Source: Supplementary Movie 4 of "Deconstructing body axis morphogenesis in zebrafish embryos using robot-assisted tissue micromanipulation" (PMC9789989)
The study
The authors use a robotic microsurgery platform to cut, confine or ablate parts of the zebrafish embryo tail, and film what happens to body axis elongation and segmentation.

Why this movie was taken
It belongs to a series of dissections making successively smaller posterior pieces. A tail explant (somite 11 to the end of the tailbud, from a 15-somite stage embryo) was cut again into an anterior piece (explant-A) and a small posterior piece (explant-P, the tailbud end). Both lie in one agarose well, whose walls frame the view, and are labelled. Explants were generally left 30 min to 1 h after surgery before imaging. Bright-field time-lapse with no fluorescent marker shown; the transgenic line is not stated for this movie. The printed clock runs from 00:00 to 05:00, most likely hours:minutes. Scale bar 100 µm. The text size labels stay fixed while the tissue may move.

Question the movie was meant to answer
How do the shape and length of each piece, especially the small posterior one, behave over time once separated?

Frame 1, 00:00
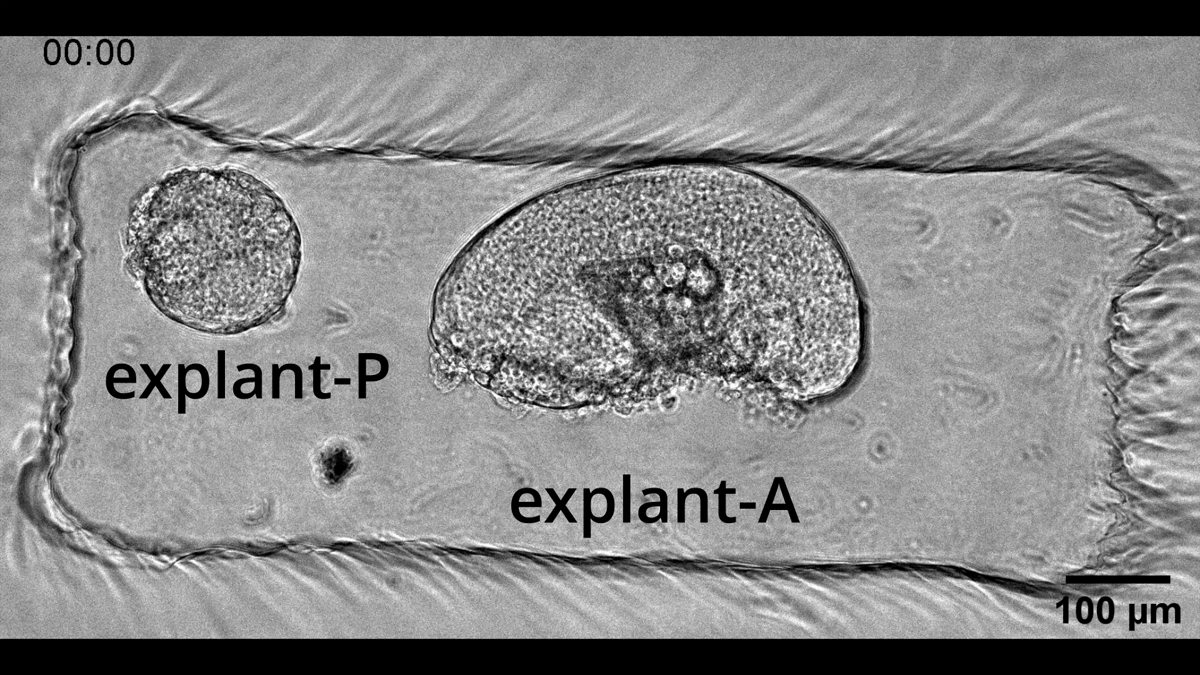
The zebrafish tailbud is the growth zone of the body axis. Its progenitors, including neuromesodermal cells, feed the neural tube and the presomitic mesoderm, while notochord precursors extend the midline. In the intact embryo, cells leaving the fluid-like tailbud enter stiffer presomitic mesoderm, which the segmentation clock and the Wnt/FGF gradients divide into somites; elongation draws on cell flow, convergence and notochord extension. Cutting the tail in two asks whether the tailbud end can still lengthen without the anterior tissue, and how the anterior piece behaves without its progenitor source.

Both pieces have already rounded up or curled since surgery. Explant-P is a nearly circular ball about 160 µm across with no evident long axis, as expected if cohesive, fluid-like tissue minimises its surface after cutting, probably helped by epidermis closing over the wound. Explant-A, roughly 400 µm long, is bent into a bean with a smooth, taut-looking convex margin. Loose, rounded cells fringe its concave side, probably shed from damaged or still-open tissue, and the dark core with large vesicles may be trapped yolk or dying cells. Neither piece shows clear somite boundaries, but bright-field contrast through thick tissue could hide them, so patterning cannot be judged yet.

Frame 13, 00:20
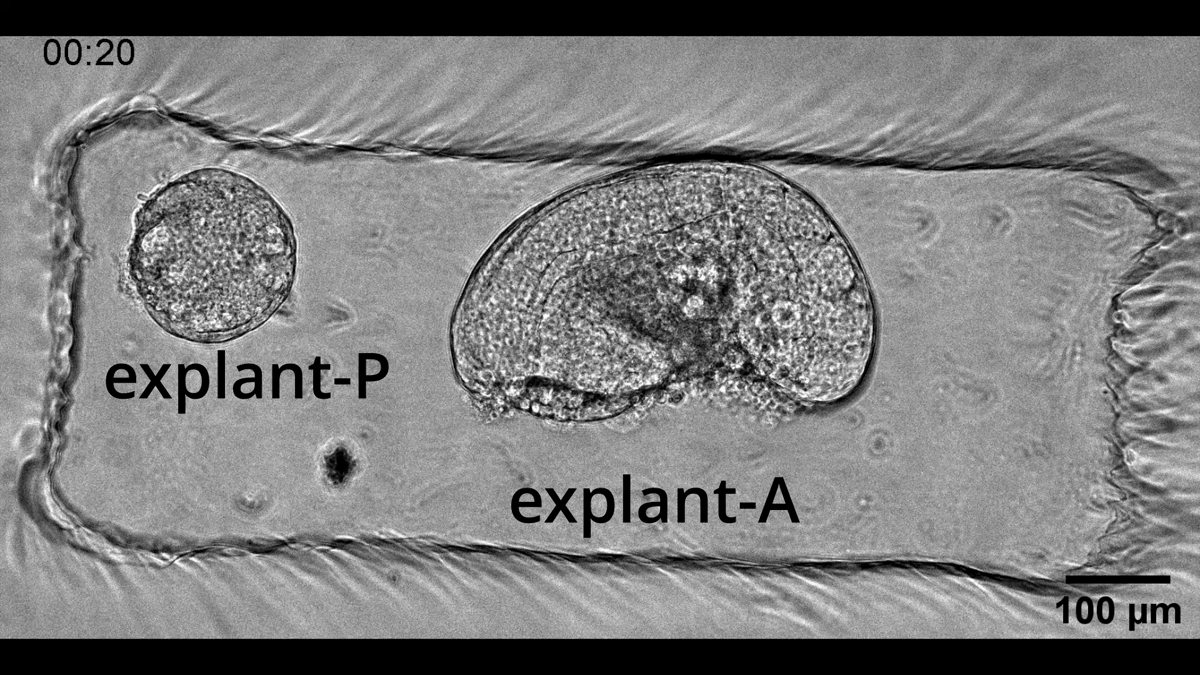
Explant-A seems to have kept its axial organisation despite the cut, and its segmentation now becomes visible. From about 00:10, fine dark curved lines appear inside it, and by 00:20 they run roughly parallel to its convex margin. These are probably interfaces between long tissues such as neural tube, notochord and paraxial mesoderm, bent along with the piece. Between 00:10 and 00:20, short notches also cut into the convex flank of one arm, about 50–65 µm apart, with fainter cross-lines continuing toward the middle of the bend. They mark off roughly four blocks, about what is expected from somite 11 to the newest somites of a 15-somite tail. Several notches and the long lines appear almost together, so a roll of the tissue or a focus shift probably exposed boundaries that already existed, though tissue recompacting after surgery could also sharpen them.

Explant-A has not lengthened; it shifts and tilts by 10–20 µm. Its ragged concave side looks somewhat more sharply bounded, which would fit epidermis sealing the wound, but loose cells remain.

Explant-P is still a ball about 160 µm across, with a more distinct rim and a few clear, rounded patches beneath it. The rim fits a closing epidermal cover; the patches could be fluid spaces or swollen cells. So far the tailbud end has not re-established a long axis.

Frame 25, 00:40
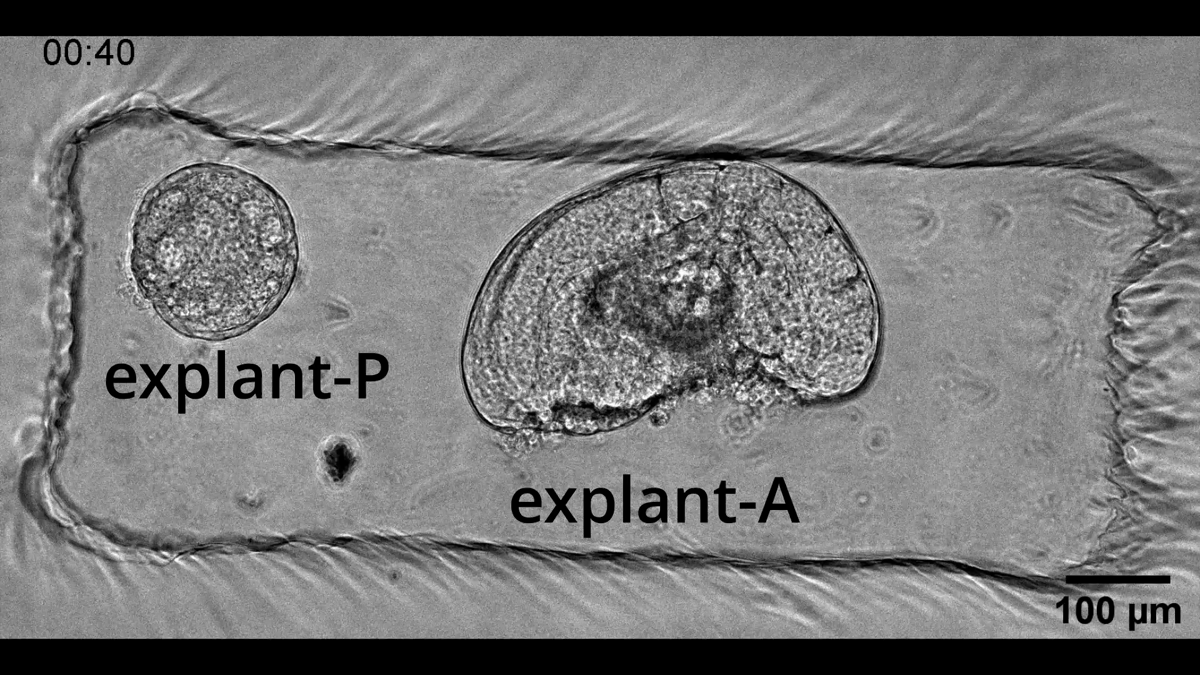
Explant-A is clearly segmented: the furrows already notching its convex flank at 00:20 deepen, and they outline blocks about 50–60 µm long, a plausible size for zebrafish somites. The change is strongest at the last furrow of the series, only a faint line at 00:20, which sharpens from 00:30 and by 00:40 reaches almost to the long internal boundary, probably the edge of an axial tissue. In intact embryos, somite boundary cells epithelialise and fibronectin-rich matrix fills the cleft. The piece included formed somites from number 11 onward, so a slight roll may simply be exposing older boundaries, especially as neighbouring furrows sharpen together. All the other notches lie on one side of this furrow, while the other side stays smooth. That smooth tissue is probably presomitic mesoderm, making the clearest furrow a candidate for the newest boundary.

Explant-A tilts slightly without clear lengthening, and still sheds cells along its concave side. Explant-P remains an unsegmented ball about 160 µm across; the clear patches persist, and still no long axis emerges.

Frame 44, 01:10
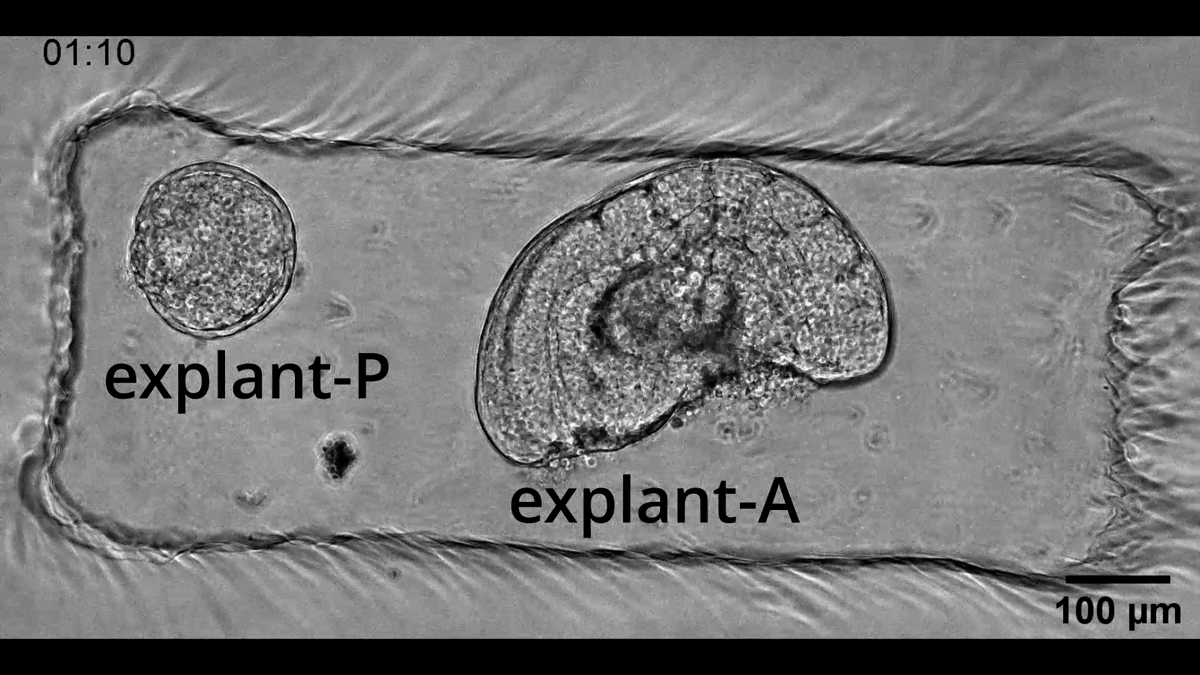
Explant-A is probably still segmenting. A new furrow notches its convex flank on the side that was smooth, about one block (roughly 55 µm) beyond the boundary I called newest. It is first convincing around 00:55 and deeper by 01:10, enclosing a rounded block with the earlier furrow. Appearing next in line within about 30 min, close to the zebrafish clock period, it supports reading that smooth tissue as presomitic mesoderm and that end as posterior. Isolated presomitic mesoderm is known to segment without a tailbud, so cells already set to segment probably need no fresh supply of progenitors; a roll exposing an older cleft is now less likely.

Long paired lines sharpen within the posterior half, probably flanking notochord or neural tube. This end tapers and swings as the whole piece tilts, with little net lengthening.

Explant-P stays a ball of unchanged size. Its clear patches fade and a thin outer layer stands out along part of its rim, probably epidermis, but it has no axis or furrows.

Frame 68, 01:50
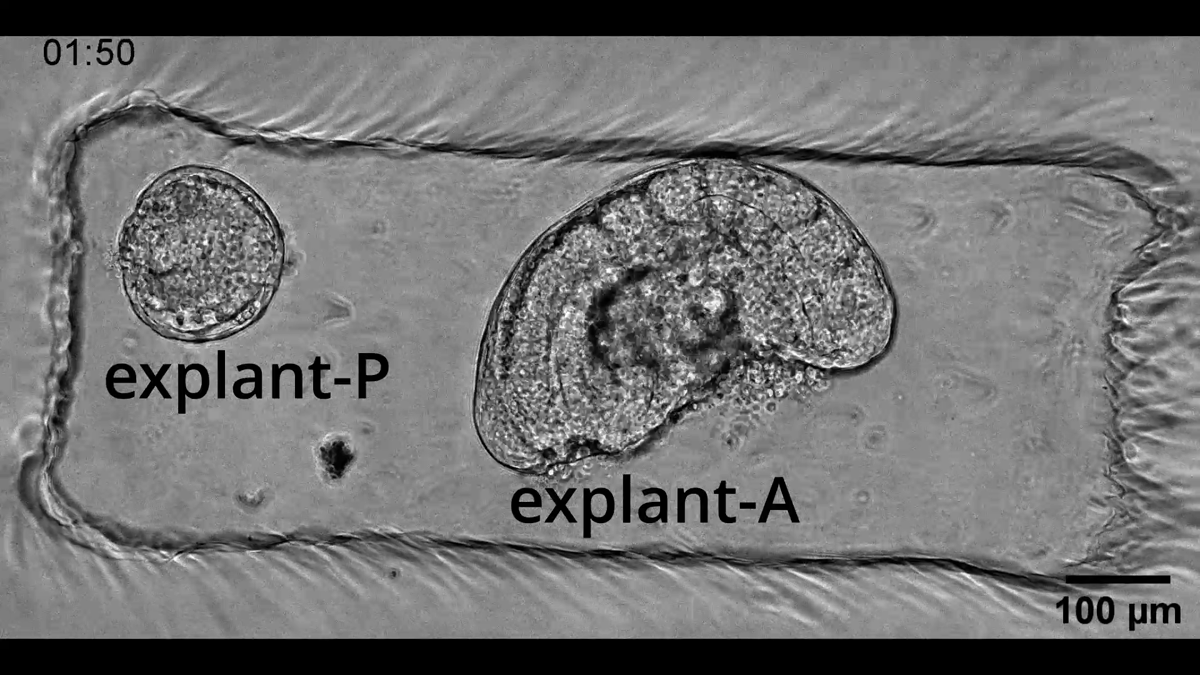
Explant-A deepens the boundary it had added by 01:10 rather than making another. By 01:30 that furrow reaches farther inward from the convex flank, and the tissue on either side rounds away from it, as expected when boundary cells epithelialise and matrix fills the cleft. The flank beyond, on the presumed posterior side, stays smooth up to 01:50, although 40 minutes is longer than one roughly half-hour cycle of the segmentation clock. Other zebrafish tail explants without a tailbud do go on segmenting, but make shorter somites (PMC6063364), so the next boundary may be late, shallow or out of focus. A long internal boundary now runs past the furrows as an arc into the anterior half, probably the edge of neural tube or notochord. The piece hardly lengthens.

Explant-P remains about 160 µm across and unsegmented. Its outer layer separates from a denser core along part of the rim, with clear pockets beneath it by 01:50, perhaps fluid collecting under epidermis, and a short dark internal edge appears. It has drifted about 10 µm, so rotation could have exposed both, and this is not yet evidence of axis formation.

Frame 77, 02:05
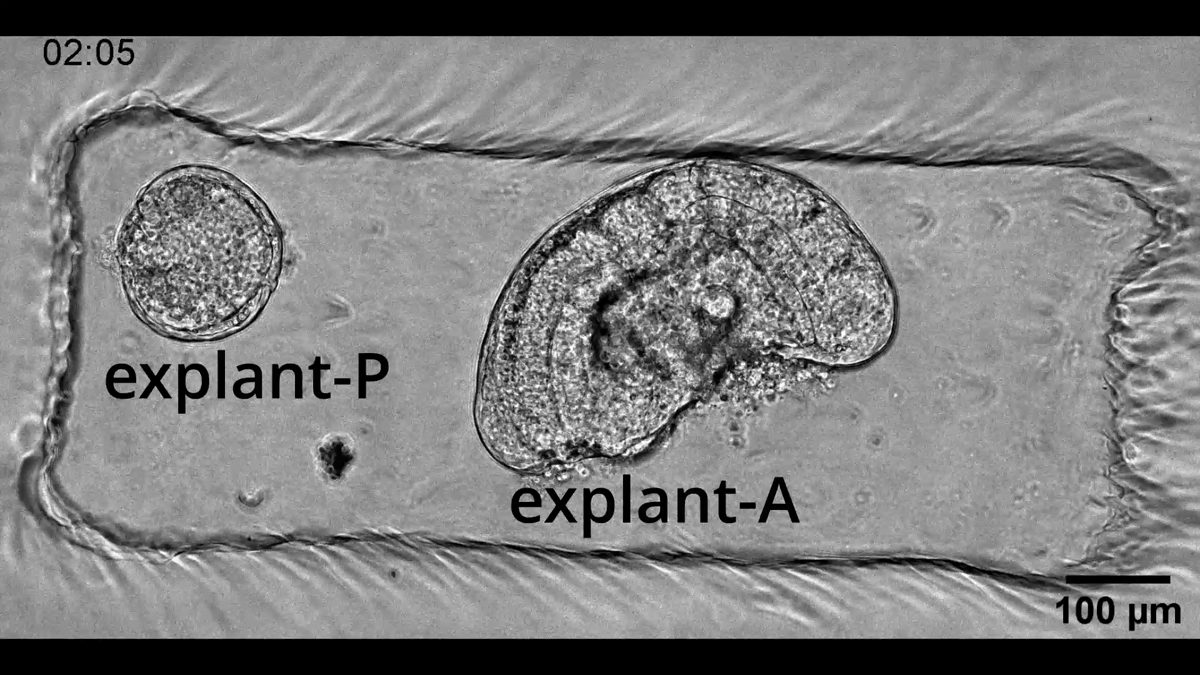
Explant-A is consolidating tissue it already has rather than adding length. In its anterior half, the long internal boundary becomes a cleaner, more continuous arc by about 02:00, running beneath the segmented flank toward the concave edge, with a second line inside it. The pair probably borders the notochord. Matrix building up around a stiffening notochord could sharpen such an interface, although a small roll into focus would look similar.

The newest furrow persists. About 35 µm beyond it, on the posterior side, a faint dark dip begins to show in the flank where a next boundary could form. A half-hour rhythm would have placed one earlier, and the dip does not yet enclose a block, so I would not count it as a somite boundary. The piece keeps its overall length and bend, and loose cells still fringe the concave side.

Explant-P remains a ball about 160 µm across. Its outer layer stays separated from the core, now along much of the rim, and the short dark internal edge is still there. Both are therefore lasting features rather than flickers, but neither amounts to a long axis.

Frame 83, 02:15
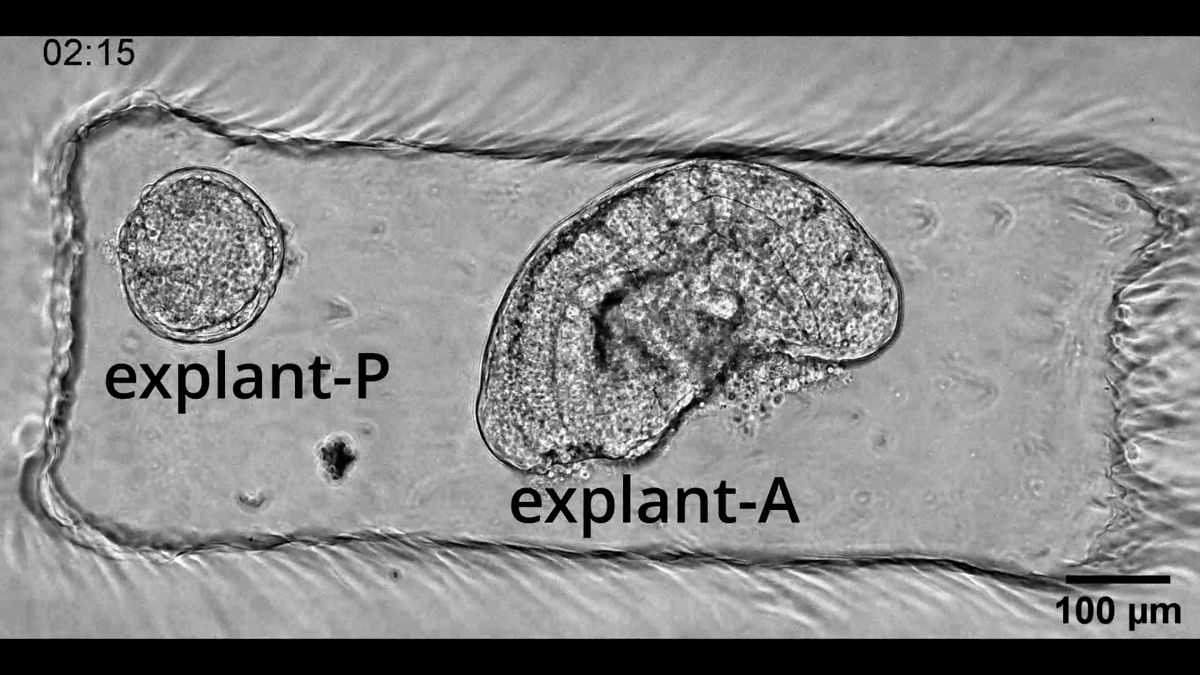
Explant-A adds no convincing somite boundary in these ten minutes, well within one clock cycle. The existing furrows and the long axial boundary persist, and the faint dip beyond the newest furrow still does not enclose a block, leaving the expected next boundary unconfirmed. The presumed anterior end moves outward by only about 5 µm and the rest of the piece shifts slightly the same way, so this is mostly drift or tilt rather than measurable elongation. Loose cells remain along the concave side.

Explant-P stays a ball about 160 µm across, with its outer layer standing off the granular core along much of the rim. This fits an epidermal cover over a narrow fluid space, although a slight roll could also accentuate it. A similar clear rim forms around the tail tip of an undivided tail explant from the same study, so the tailbud's skin may be starting fin-fold-like separation even though the tissue inside does not lengthen. No long axis or segmentation is visible.

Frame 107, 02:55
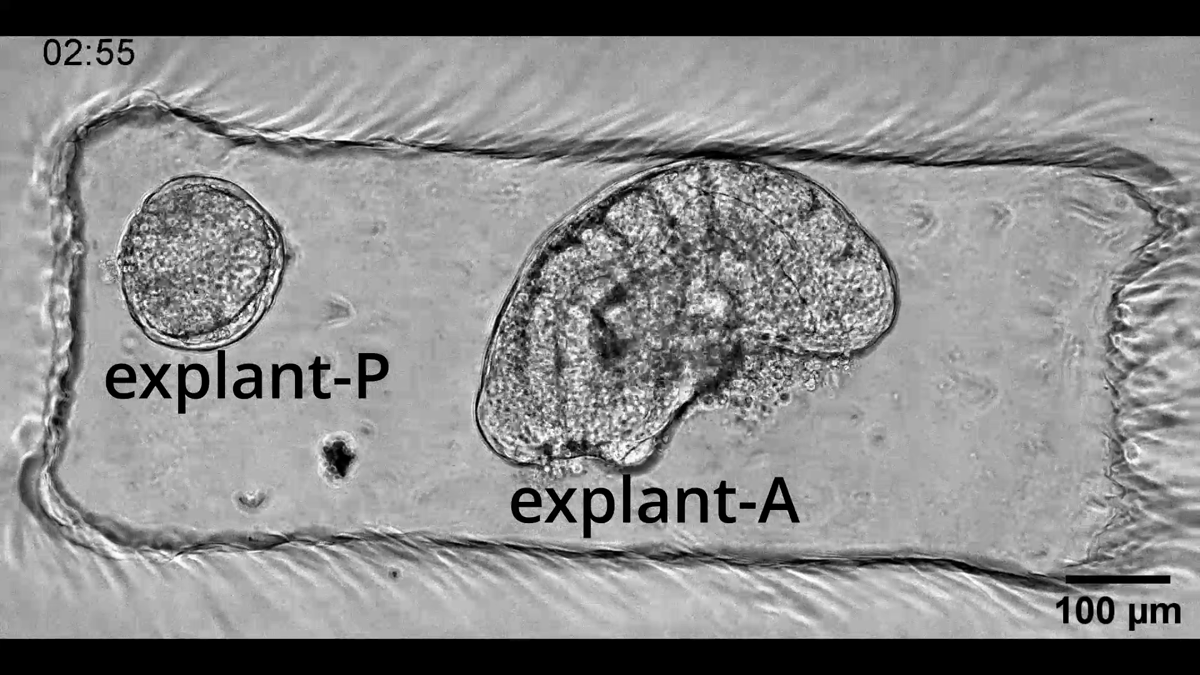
Explant-A probably adds one more, smaller block at the posterior end of its segmented row. The dip in its convex flank, about 35 µm beyond the last furrow, deepens and by 02:45 sets off a small rounded block, while older furrows sharpen and their blocks bulge. It is well over an hour since the previous furrow appeared, slower than the usual half-hour clock, unless thick tissue hid it earlier. A shorter block fits other tailbud-less zebrafish explants, which make shorter somites (PMC6063364), but the notch is shallow and a slight roll could add contrast.

A straight interface also sharpens in the posterior arm from about 02:25, probably bordering neural tube or notochord. The piece barely lengthens. A small, smooth, translucent lobe bulges on the concave side of the posterior arm, beside the face where explant-P was cut off, and the concave margin next to it indents. In an undivided tail explant from the same study, clear tissue appears in the matching place, behind the yolk on the ventral side, so the lobe may be ventral fin-fold tissue rather than only wound remodelling. Loose cells still gather farther along the concave margin.

Explant-P drifts slightly but remains a ball about 160 µm across with a separate outer layer, still without a long axis or segments.

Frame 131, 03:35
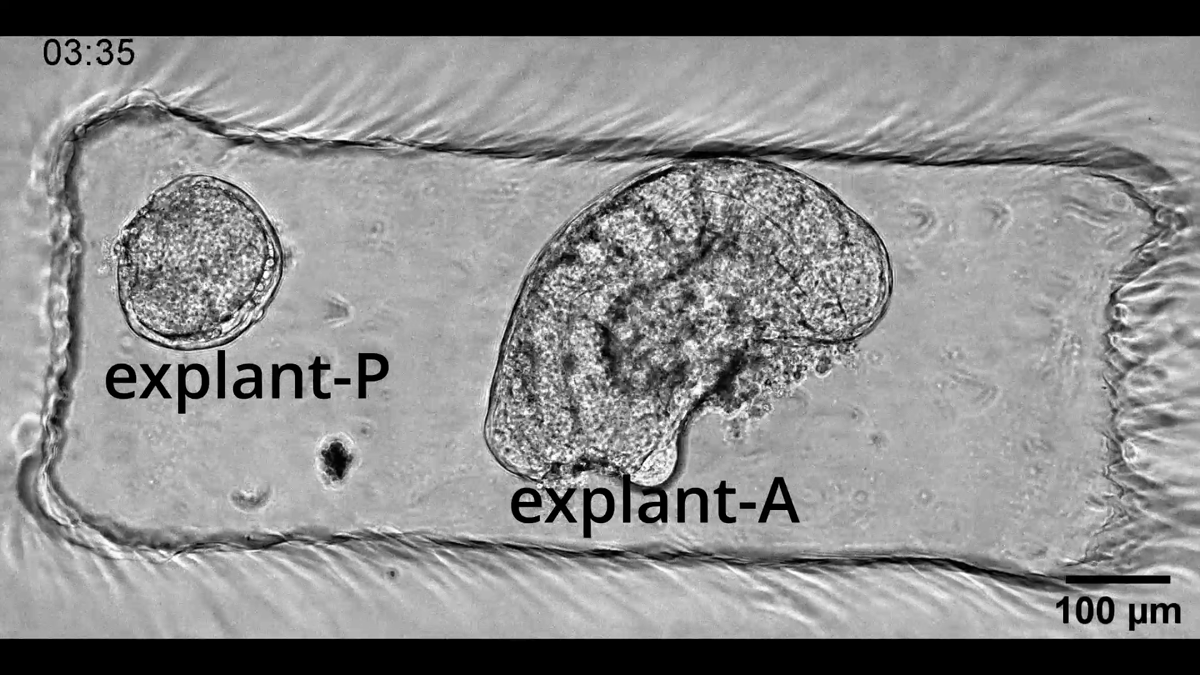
Explant-A is now changing most at its posterior end. The smooth lobe beside the posterior cut face grows steadily into a rounded, translucent knob, and the concave margin beside it becomes more sharply indented. Its place, on the concave and probably ventral side behind the dark core, is where an undivided tail explant raises clear fin-fold tissue. Median fin-fold formation normally starts around 18 hours after fertilisation along the caudal midlines, as epidermal sheets lift off a fluid-filled space (PMC4482254), about the age of this piece. Epidermis tightening round the wound could still squeeze soft tissue out, or fluid inflate a blister; without a marker I cannot separate these.

The knob carries the posterior end outward while the anterior end draws in by 5–10 µm, as the whole piece rotates. Any axial lengthening is therefore slight. In the anterior arm, a fine long interface becomes straighter and more continuous, consistent with a maturing notochord edge. The small posterior block stays set off by its furrow, which darkens after 03:15, and no further boundary appears beyond it. The presomitic mesoderm left by the cut may be running out, although the tissue is thick enough to hide a cleft.

Explant-P stays unsegmented and about 160 µm across; pockets persist beneath its outer layer, and no long axis emerges.

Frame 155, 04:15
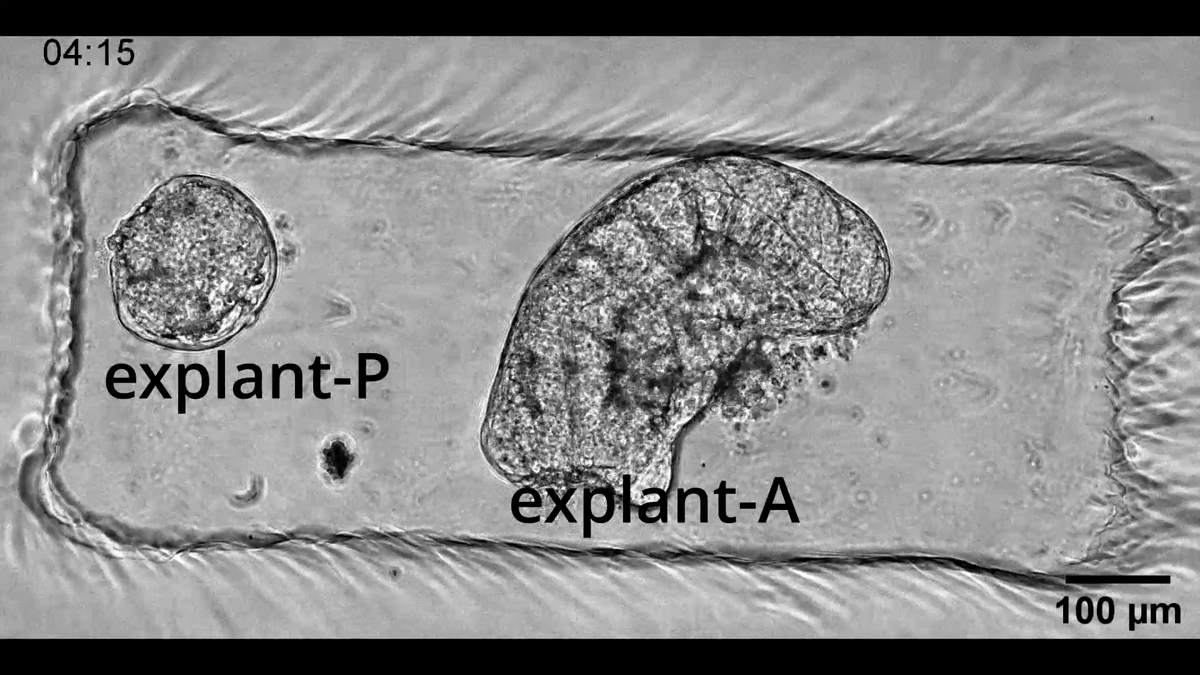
Explant-A is still remodelling beside its posterior cut, with no convincing new somite boundary. The translucent knob reaches about 20 µm farther out, but changes from a rounded, necked bulge into a tapered flap continuous with the posterior arm, and the concave margin beside it straightens. A simple fluid blister would more likely have stayed round, so ventral fin-fold tissue or spreading epidermis now seems more plausible, although fluid could still contribute. Because the anterior end barely moves and the piece also rotates and unbends slightly, this outgrowth is not clear axial elongation.

In the anterior arm, a long, thin interface becomes straighter and more continuous, especially from about 04:00, and longitudinal lines remain in the posterior arm. They probably mark notochord or neural tube edges that are maturing, or are brought into focus by a slight roll. The older furrows and the small posterior block persist, and loose cells still cling to the concave wound.

Explant-P drifts a few micrometres but remains an unsegmented ball about 160 µm across, with a few rounded cells now protruding at one edge: its tailbud tissue still shows no sustained directional extension.

